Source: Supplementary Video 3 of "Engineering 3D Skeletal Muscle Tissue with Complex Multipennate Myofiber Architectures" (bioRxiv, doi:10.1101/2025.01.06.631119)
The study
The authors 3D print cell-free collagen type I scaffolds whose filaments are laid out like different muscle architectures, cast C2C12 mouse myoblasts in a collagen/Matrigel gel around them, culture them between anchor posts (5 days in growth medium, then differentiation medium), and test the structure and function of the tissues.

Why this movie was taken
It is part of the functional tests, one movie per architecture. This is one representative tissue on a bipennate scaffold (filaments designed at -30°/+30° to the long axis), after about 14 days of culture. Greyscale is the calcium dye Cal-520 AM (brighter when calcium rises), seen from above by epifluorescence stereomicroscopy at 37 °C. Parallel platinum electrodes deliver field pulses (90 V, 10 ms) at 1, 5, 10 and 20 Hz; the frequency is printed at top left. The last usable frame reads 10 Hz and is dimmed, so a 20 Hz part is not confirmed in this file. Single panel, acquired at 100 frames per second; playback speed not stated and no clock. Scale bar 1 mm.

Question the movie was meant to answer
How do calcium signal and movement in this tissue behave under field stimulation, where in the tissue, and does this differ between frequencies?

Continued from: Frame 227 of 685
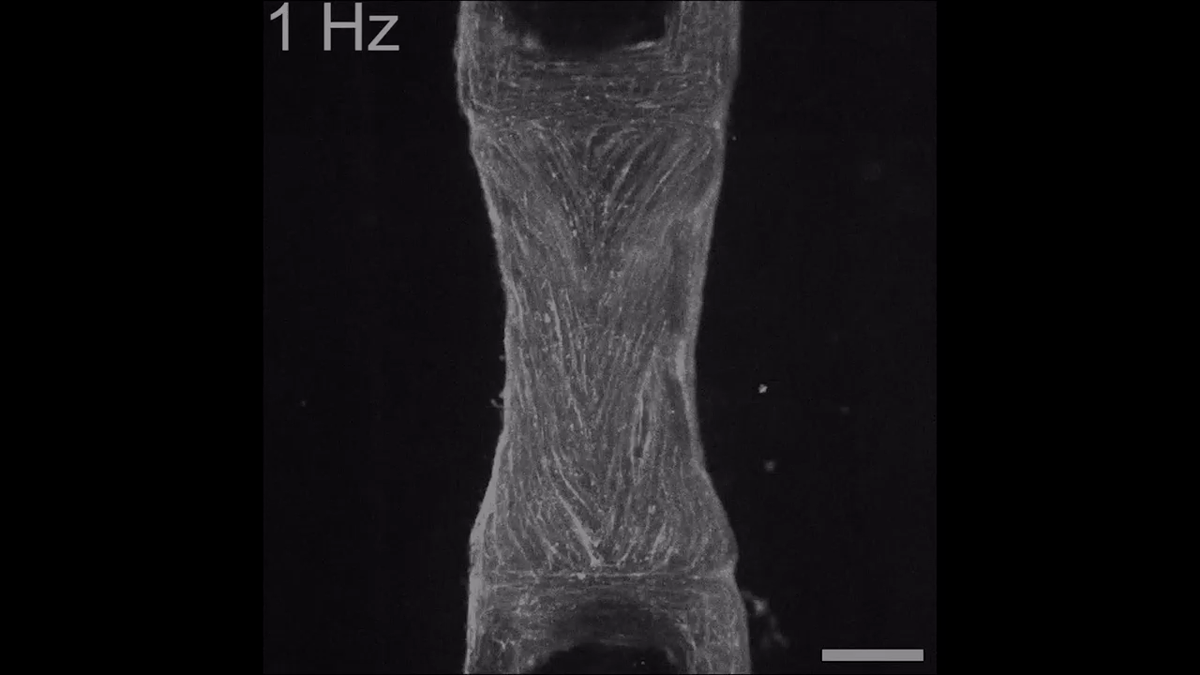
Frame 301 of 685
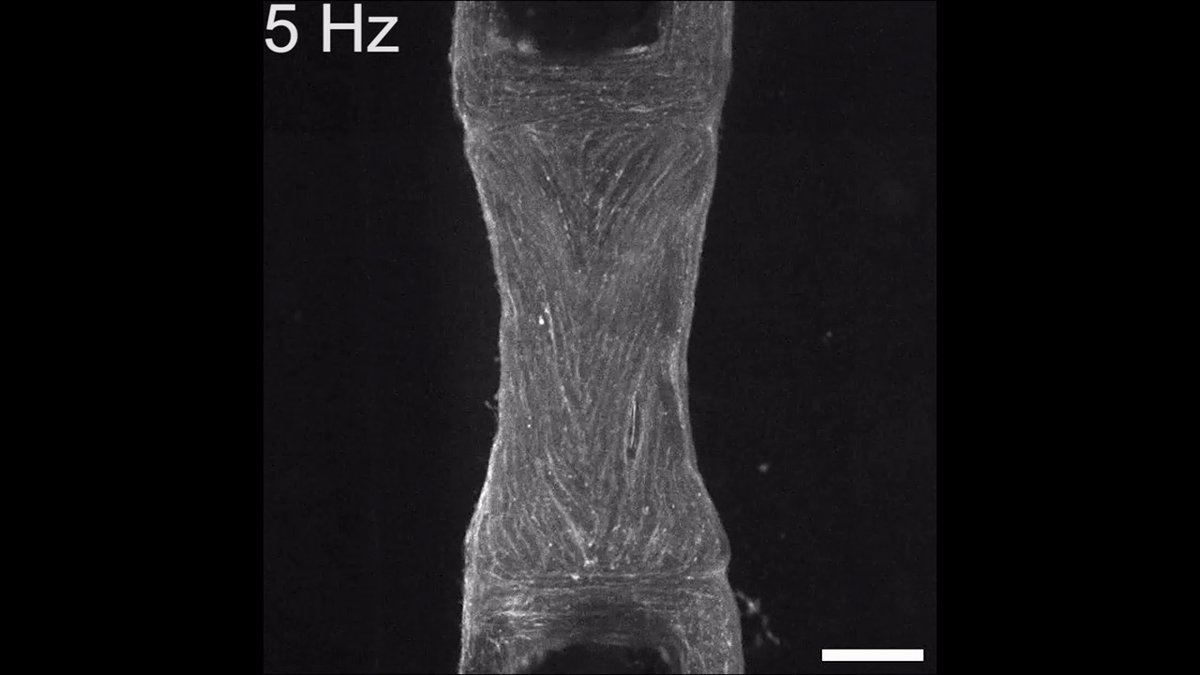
The myotubes are now paced at 5 Hz, and the same bundles release calcium with every pulse instead of locking into a permanently raised level. Cal-520 in both arms of the V, the lower left flank and the strands around the V tip rises and falls about every six frames, 0.2 s on my inferred timing, from the fade-in onwards, with no missed response. Peaks and troughs keep their heights. SERCA thus clears much of each load within 0.2 s, although at 1 Hz some signal remained six frames after a peak, so the troughs may not reach true rest. Display scaling and focus differ in this clip, so absolute levels cannot be compared with 1 Hz. The final frame catches a new rise, stronger near the lower anchor than above the waist.

The whole tissue, anchors included, shifts slightly and changes scale at the cut, which is repositioning or refocusing. Within the 5 Hz clip each pulse still produces a mechanical response: the anchor ends close and part by about 13 µm in step with calcium. A pulse now arrives before relaxation is complete, so these are probably partly summed twitches.

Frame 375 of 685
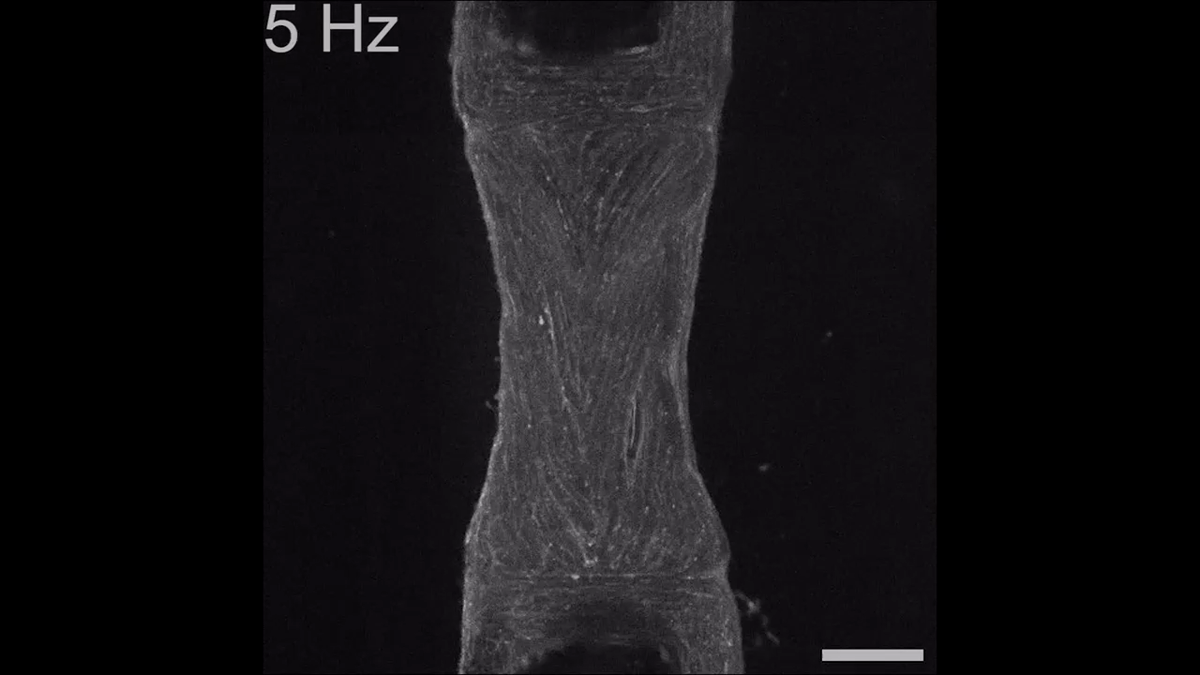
The myotubes follow 5 Hz pacing beat for beat without building up towards a calcium plateau. About a dozen transients pass in this interval, roughly six frames apart, each raising Cal-520 in the left flank near the lower anchor, the slanted bundles beside it and the left arm above the waist, then letting it fall. I was therefore wrong to leave room for slow pacing errors: peaks and troughs stay level, with no upward trend and no failing pulse. SERCA and release have reached a steady balance, in which each pulse adds about what is cleared before the next.

The opening frame is the start of a response, bright near the lower anchor while the left arm above the waist is still near its trough.

The muscle twitches in step, its anchor ends closing and parting by about 13 µm per pulse around a steady mean length, and its waist moving slightly from side to side. Sustained shortening beneath these oscillations is likely, but the clip contains no rest to measure it from.

The final overall dimming includes the label, so it is a video fade.

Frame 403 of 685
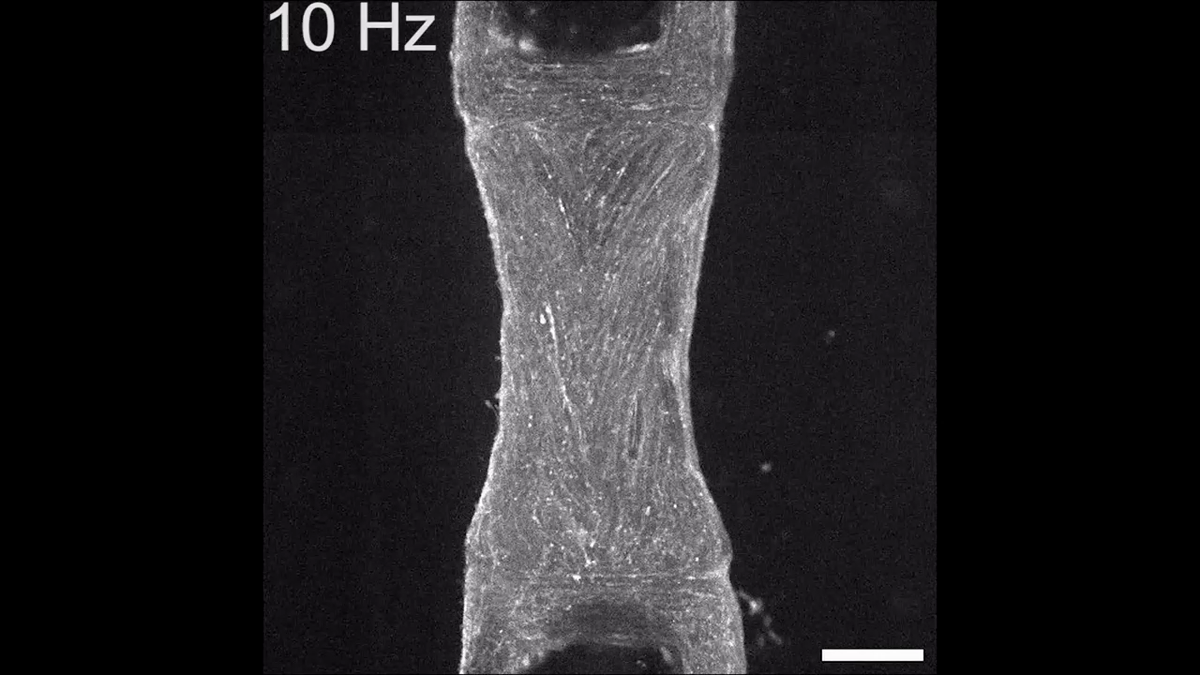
The myotubes are still answering 5 Hz pulses as that clip fades out, and are at rest when the 10 Hz clip opens. Cal-520 looks much brighter at the end, but the printed label brightens too as the clip fades in, and the noise in the surrounding medium rises, so this is not a tissue-wide calcium rise.

The pattern is more telling. The slanted bundles inside the lower anchor, reliable responders at 1 Hz, barely stand out from their neighbours, and the left arm above the waist is again nearly featureless. Round spots, the long left-arm strand and the right-waist patch dominate instead, much as between 1 Hz pulses.

Even in the troughs at 5 Hz those bundles stood out more from the crosswise bands than they do now, by about a third of their full swing, so they probably held some residual calcium between pulses rather than fully clearing it. A focus change at the cut could contribute. The image scale also shifts slightly in both directions between the clips, so resting length cannot be compared and no lasting shortening after 5 Hz can be judged.

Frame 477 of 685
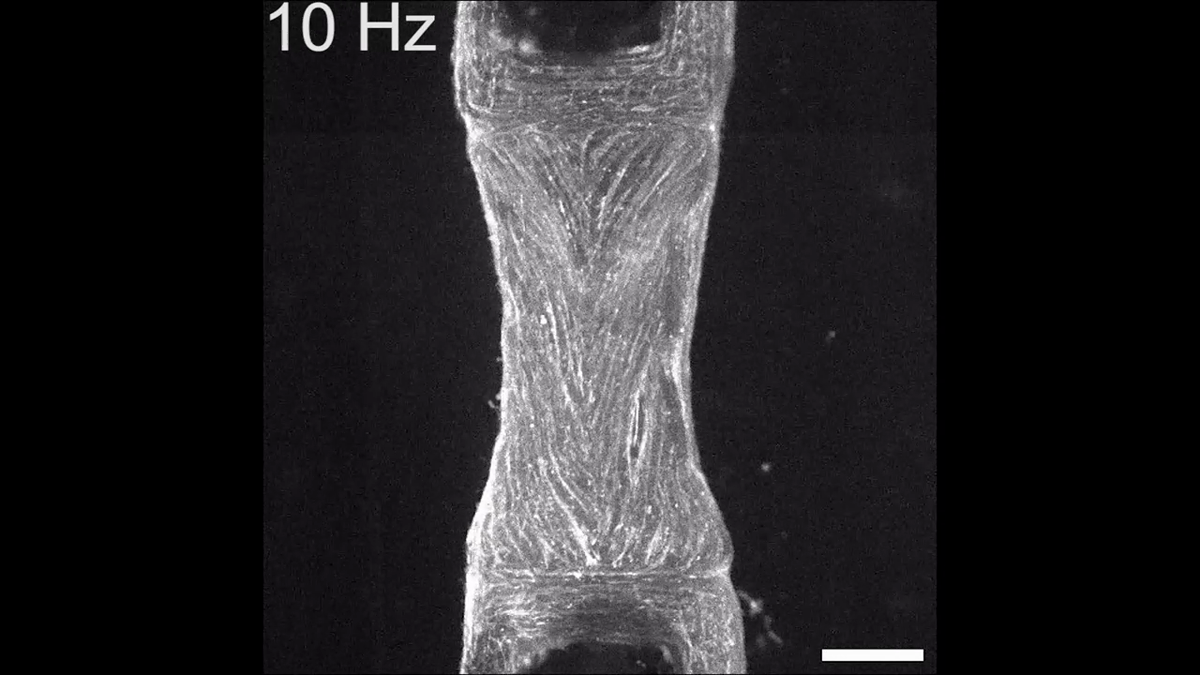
The myotubes now release calcium faster than they can clear it, so the 10 Hz train holds them raised and contracted instead of letting them return to rest. They stay quiet for at least the first dozen frames. Cal-520 then jumps within two frames in both arms of the V, most strongly in the left flank and slanted bundles near the lower anchor, climbs a little further and remains high for about sixty frames. Early in the plateau it stands higher above rest than a single 1 Hz transient did, fitting summation. A ripple on the plateau, consistent with one transient per pulse every three frames, deepens as the train goes on.

The plateau sags by about a quarter, though the label stays bright. Ryanodine receptor inactivation, partial sarcoplasmic reticulum depletion or weakening excitation are possible; bleaching could add a little.

Strands around both posts, some of them crosswise, now stand out, so the anchor regions are more responsive than 1 Hz suggested.

The muscle shortens smoothly over roughly half a second to about 35 µm, or 0.75% of the length between its anchor ends, twice the 1 Hz twitch, and holds it with little ripple. Mechanical fusion is therefore more complete than calcium fusion.

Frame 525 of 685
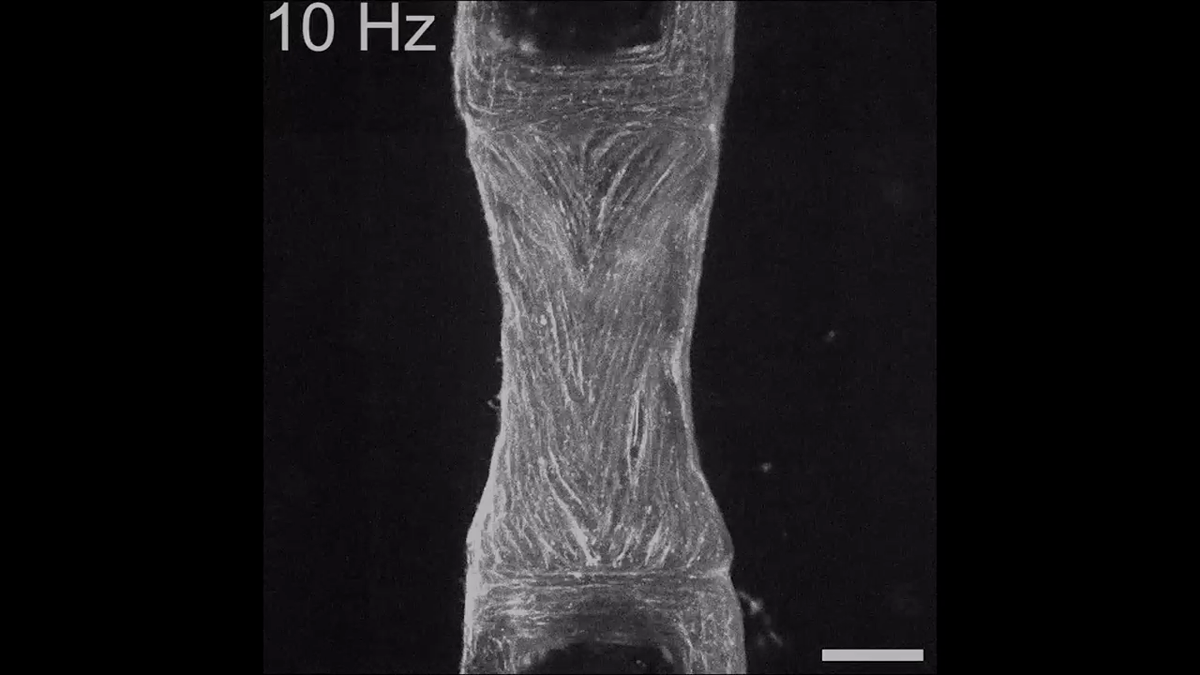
The myotubes hold their raised calcium level and their contraction as 10 Hz pacing continues, with release and SERCA uptake nearly balanced. Cal-520 stays well above rest in both arms of the V, the lower left flank and the slanted bundles inside the lower anchor for at least 40 frames, about 1.3 s on my inferred timing. It is not smooth: the signal dips and recovers regularly, as expected for one release per pulse, and by the end each trough gives up about a third of the raised signal. Calcium transients are thus summed but only partly fused, and SERCA still removes an appreciable share of calcium within 0.1 s.

The earlier sag continues only slightly, so sarcoplasmic reticulum depletion or failing excitation is not progressing fast. The lower left flank is partly saturated at the peaks, however, and would hide a modest decline.

Shortening stays near 33–35 µm with hardly any ripple, so force is nearly fused while calcium still oscillates, probably because cross-bridges and elastic tissue relax more slowly than calcium falls.

The final dimming includes the label, so it is a video fade; the bundles still stand out beneath it, and recovery is not shown.

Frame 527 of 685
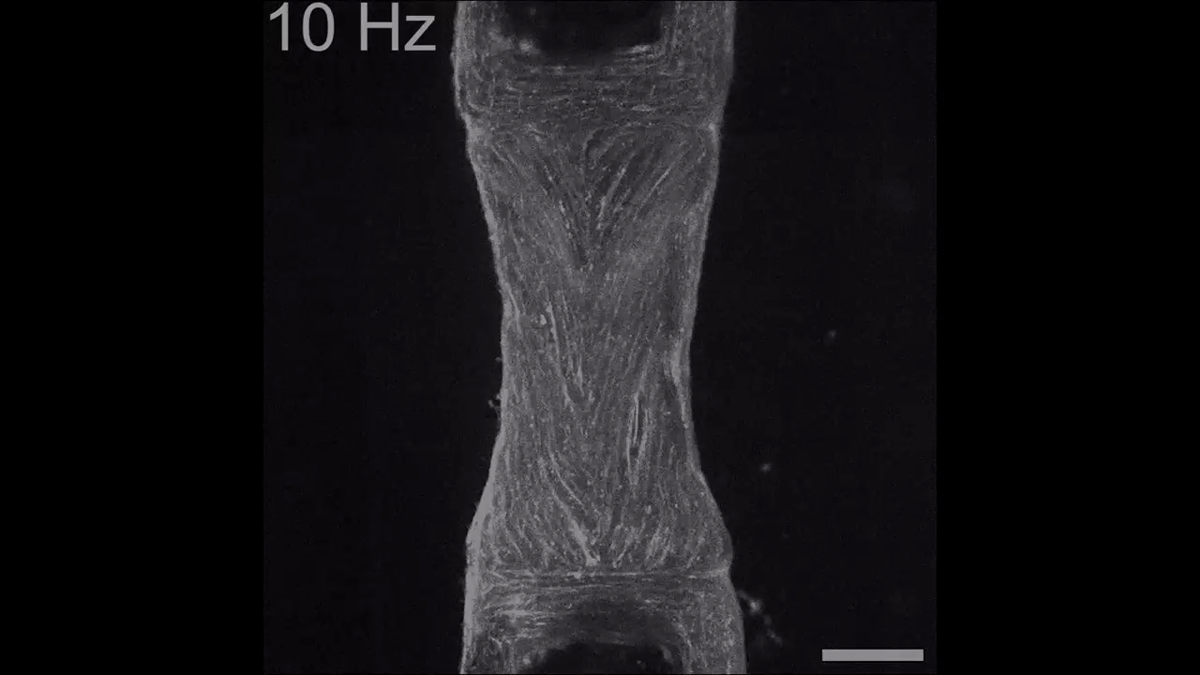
The myotubes lose some calcium over these two frames, about 0.07 s on my inferred timing, or roughly two-thirds of a 10 Hz cycle. Much of the dimming is the continuing video fade, since the label and scale bar darken too. Yet allowing for the fade the tissue also dims strand by strand: several slanted strands in the left arm and inside the lower anchor sink towards their neighbours, while the slit margins and right-waist patch, prominent at rest, stand out relatively more.

This is most likely a trough between pulses, with SERCA lowering calcium before the next release. The dip comes six frames after the previous sampled trough, as successive dips have done, and its depth in the left arm matches theirs. It needs no end of pacing to explain it. The 10 Hz plateau therefore still carries ripple, and fusion of the calcium transients is incomplete.

Shortening eases by perhaps 3 µm from about 33 µm, close to the limit of what can be measured, so the muscle stays contracted through the trough.

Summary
The muscle is a sheet of C2C12 myotubes that follow the bipennate scaffold, slanting from both flanks to converge on the midline. Each field pulse probably depolarises many myotubes directly, so their sarcoplasmic reticulum releases calcium together, the tissue shortens, and SERCA then pumps the calcium back.

At 1 Hz the tissue produced five transients, rising near frames 104, 134, 164, 194 and 224 (the last under a video fade), after one during the fade-in. The 30-frame spacing implies about 33 ms of real time per frame. Calcium rose within two frames, fell mostly within five to nine (0.17–0.3 s), and returned to rest. Each pulse gave a twitch of about 18 µm (0.4% of the length between the anchor ends), peaking just after calcium and relaxing fully.

At 5 Hz (about frames 240–385) every pulse gave a separate transient, about six frames apart, with level peaks and troughs and a mechanical swing of about 13 µm. At 10 Hz (about frames 390–535) the myotubes began quiet, then from frame 416 held calcium high with a ripple that deepened to about a third of the raised signal, while shortening reached about 35 µm (0.75%) and was nearly fused. The file also contains a 20 Hz part (about frames 540–670, after the last note): quiet until about frame 584, then a smooth calcium plateau without resolvable ripple, with about the same shortening as at 10 Hz.

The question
The movie answers this well for timing and movement, less well for amplitude. Release is tissue-wide and synchronous, strongest in the slanted bundles, left arm and lower left flank (about a third over rest at 1 Hz) and weakest in the crosswise anchor bands (about a tenth). Responses go from separate (1 Hz), to separate with probable residual calcium in the troughs (5 Hz), to partly fused calcium with nearly fused shortening (10 Hz), to fused calcium (20 Hz). Both anchor ends are drawn towards the waist and the waist shifts towards the right edge, in step with calcium, while debris outside stays still. This approach to tetanus matches engineered human muscle, where twitch force grows with stimulation frequency (PMC5760720). Shortening between posts stands in for force here but does not measure it. Different display scaling, a slight change of image scale between clips, saturation in the lower left flank and the lack of a rest period at 5 Hz limit comparison of amplitudes. At the start of some 1 Hz pulses the lower half brightens first within one frame; line-by-line camera exposure probably explains this, and no wave is demonstrated.

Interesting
1. The same strands respond at every 1 Hz pulse, while neighbours and crosswise anchor bands respond weakly. This could reflect fibre angle to the field, myotube maturity or dye loading. I am confident of the pattern, not the cause. Rotating the electrodes, then staining for sarcomeric actinin and ryanodine receptors in the same tissue, would separate these.

2. Calcium falls at different speeds in different places. Four frames after the peak, about 0.5–0.6 of the rise remains at the right waist, the slit margins and the lengthwise strands beside the upper post, against about 0.4 in the slanted bundles, at all four fully visible pulses. These cells may have less SERCA or be immature, though out-of-focus tissue could blur the decay. Confidence in the difference is moderate, in the cause low. Confocal decay measurements with a ratiometric dye, then SERCA staining, would test it.

3. The tissue bows as it shortens: the waist moves about 7 µm towards its right edge at 1 Hz and about 15 µm at 10 Hz. The left side responds more strongly, so unequal pull by the two arms may bend the strip, as a strip bends when one side shortens more. The slit in the right arm shifts sideways with it and does not narrow. Confidence is high for the movement, low for the cause. Tracking embedded beads with and without a myosin inhibitor, and in tissues with balanced arms, would tell.

